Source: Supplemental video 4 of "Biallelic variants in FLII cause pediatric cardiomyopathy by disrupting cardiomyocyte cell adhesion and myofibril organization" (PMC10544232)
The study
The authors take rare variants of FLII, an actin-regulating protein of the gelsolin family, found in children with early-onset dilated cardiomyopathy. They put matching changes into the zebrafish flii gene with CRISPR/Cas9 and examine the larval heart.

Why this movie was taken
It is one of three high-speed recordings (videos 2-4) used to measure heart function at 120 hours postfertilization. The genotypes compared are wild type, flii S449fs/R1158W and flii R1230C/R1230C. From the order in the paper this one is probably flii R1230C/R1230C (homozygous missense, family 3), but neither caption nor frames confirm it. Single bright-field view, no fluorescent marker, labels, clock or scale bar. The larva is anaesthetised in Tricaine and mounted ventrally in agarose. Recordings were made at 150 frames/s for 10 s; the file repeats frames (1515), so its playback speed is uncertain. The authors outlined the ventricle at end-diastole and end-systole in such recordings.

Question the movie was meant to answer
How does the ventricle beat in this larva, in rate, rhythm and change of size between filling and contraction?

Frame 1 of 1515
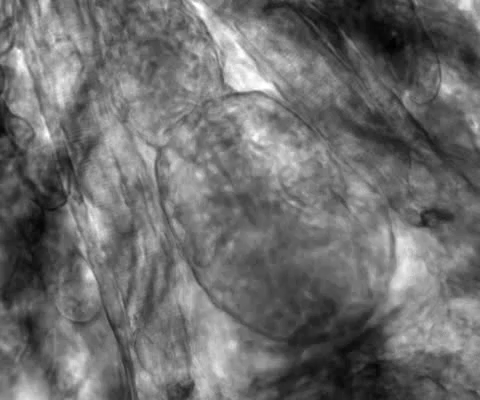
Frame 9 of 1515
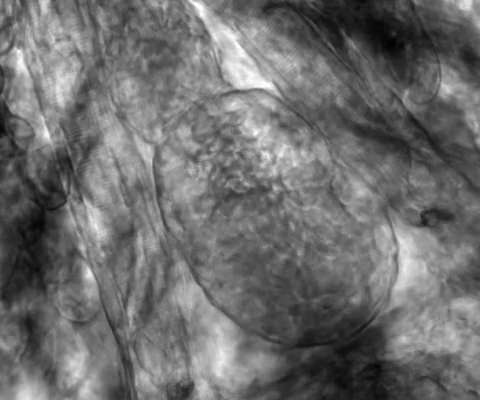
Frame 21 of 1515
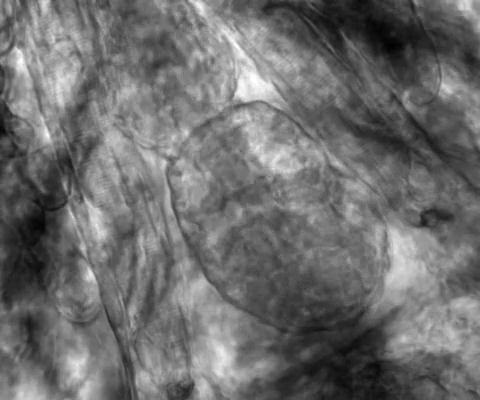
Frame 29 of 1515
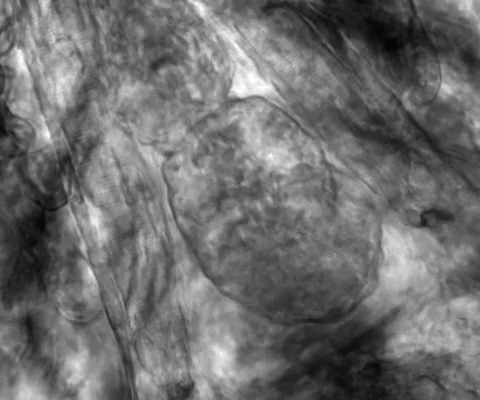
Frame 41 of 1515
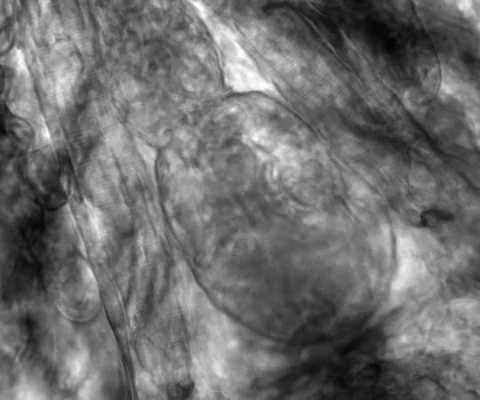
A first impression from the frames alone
The ventricular base springs back toward the bulbus before the ventricle refills. Seen: in every beat of the kymograph the base wall has a sharp innermost point, then returns almost fully and ends in a flat or notched peak. In frames at this phase (389, 821, 1253, 865, 1297) the base wall is already at its full-diastolic position while the posterior rim is still contracted and the chamber is still small. The return therefore cannot be filling; the whole small ventricle has shifted anteriorly. It coincides with withdrawal of the bulbus edge. Inference: contraction pulls the base down and stretches the bulbus and outflow, and their elastic recoil pulls the base back. This would resemble the valve-plane motion of larger hearts. In this larva it might draw the inflow region over blood in the hidden atrium and so aid the rapid step that follows. The alternative is early relaxation at the base with the apex still active, which would move blood inside the ventricle without ejecting it. The probable wild-type movie was noted to have the same order, so this is not proposed as a variant effect.

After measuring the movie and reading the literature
Fish ventricle slides back outward before it refills
In three of three zebrafish larvae filmed, the still-small ventricle slid back toward the outflow chamber at the end of each squeeze and refilled only afterwards; what drives the slide was not tested.

What drives the motion could not be tested: nothing here alters the bulbus, reports calcium or shows the atrium. What follows is the motion itself, in three larvae, one per presumed genotype.

At the end of ejection the ventricular wall next to the bulbus reaches its innermost point and turns outward, while the opposite end is still moving inward. In single frames the base was ahead in 37/37 beats of this movie (base 94%, rim 6% recovered), 40/40 of video 2 (59% and -4%) and 42/42 of video 3 (56% and 4%). The early return is thus nearly complete only in the main movie; in the others the rest comes with filling. The dip or notch that follows is clear only in the main movie.

The first reader argued that this cannot be filling. In the main movie the projected area had regained 7% of its swing when the base was 78% back. Depth is not seen, and area was not measured in the other larvae.

Is the ventricle moving, or is its base relaxing early? Tissue motion fitted as translation plus stretch gave 6.6, 10.5 and 15.3 px of shared movement toward the base in the three larvae, with axial strain of +1.6, -0.8 and +3.1%. Both halves of the main recording agree. Translation therefore dominates. Against a pure shift, the base moved 9.9 px and the apex about 6 in the main movie, so some basal muscle lengthens, and over longer windows videos 2 and 3 show steeper gradients as the apex starts to refill.

In the main movie the bulbus narrows at this time, and its edge leads the base by about one 6.6-ms bin (95% 0.6-1.5 bins). This is what elastic recoil would give, and the reverse order would have counted against it. But joined structures move together, the two curves differ in shape, and the bulbus goes on narrowing long after the base has stopped. A push from the atrium, or recoil of other attachments, remains open, as does any benefit to filling.

The paper reports only end-diastolic and end-systolic size, rate and kymographs: Figure 2 and Supplemental Figure 6 show neither translation nor wall order. The nearest paper opened, PMC11200724, describes the human equivalent: shortening pulls the aortic root down and stretches the aorta. PMC4328963 treats valve-plane return as a piston, and PMC8596013 covers bulbar recoil in trout. What is left as new is the bodily return of a contracted larval ventricle before refilling: a new case of a known kind, in three larvae, with no evidence of a variant effect.

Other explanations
1. Base relaxes first while the apex still shortens, without translation. For: basal third lengthens about 4 px; over longer windows videos 2 and 3 show base-to-apex gradients (14.4->3.4 px by bin 9; 17.2->7.7 px by bin 5 and 20.8->3.1 px by bin 9), but bin 9 includes the start of apical refilling. Against: up to bin 4-5 the affine fit gives 6.6, 10.5 and 15.3 px of shared motion with axial strain of only +1.6, -0.8 and +3.1%. About 10% as main cause; over 80% as a contributor in the main movie.
2. Push from the hidden filling atrium, or recoil of pericardial/venous attachments. For: the atrium should be filling then (general knowledge). Against: nothing visible tests it. About 30%.
3. Early filling at the base. Against: area regains 7% by bin 5 in the main movie. Depth is unseen. About 7%.
4. Drift, duplicated frames or folding artefact. Against: static tissue 0.3 px; halves agree; 119/119 unfolded beats. Under 3%.

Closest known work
Nearest: PMC11200724 (opened, passages): human simulation; long-axis shortening displaces the aortic root apexward and stretches the ascending aorta. Same: base pulled from a stretched outflow vessel. Differs: in silico, human.
PMC4328963 (opened in full): human valve plane as a piston; hydraulic force aids diastolic return; lists elastic recoil as another mechanism. Differs: return accompanies filling, human.
PMC8596013 (opened, passages): trout bulbus expands and recoils as a windkessel; no ventricular motion.
PMC8284633 (opened, passages): segmental myocardial velocity in larval zebrafish; the passages read do not report this sequence.
PMC10283270 (opened, passages): displacement of selected larval heart cells, not this sequence.
PMC2291041 (opened, passages): one wall site in 2-5 day embryos; cannot separate translation from shortening.
Left as new: in three 120-hpf larvae, the contracted ventricle translates toward the bulbus before the apex refills.

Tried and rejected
- 379 distinct frames (background) does not fit: all 505 kept frames differ.
- First bulbus tracker jumped between features; replaced by a half-height crossing away from the junction. Nearer the junction the edge moves with the base and then partly re-advances, so that trace was not used for timing.
- First tracker in videos 2 and 3 failed or jumped; replaced by a cyclic path search and checked in single frames.
- Lost contour points interpolated.
- Template correlation in videos 2 and 3: the video 2 base still resembled its innermost more than its outermost template (0.56 vs 0.28), and video 3 likewise (0.92 vs 0.87). This does not favour a near-complete base return there, and agrees only with a partial one (56-59%).
- Fast-filling flow (9->17) fits less well (0.935) and is not relied on.
- Video 2 and 3 affine masks are hand-set ellipses.

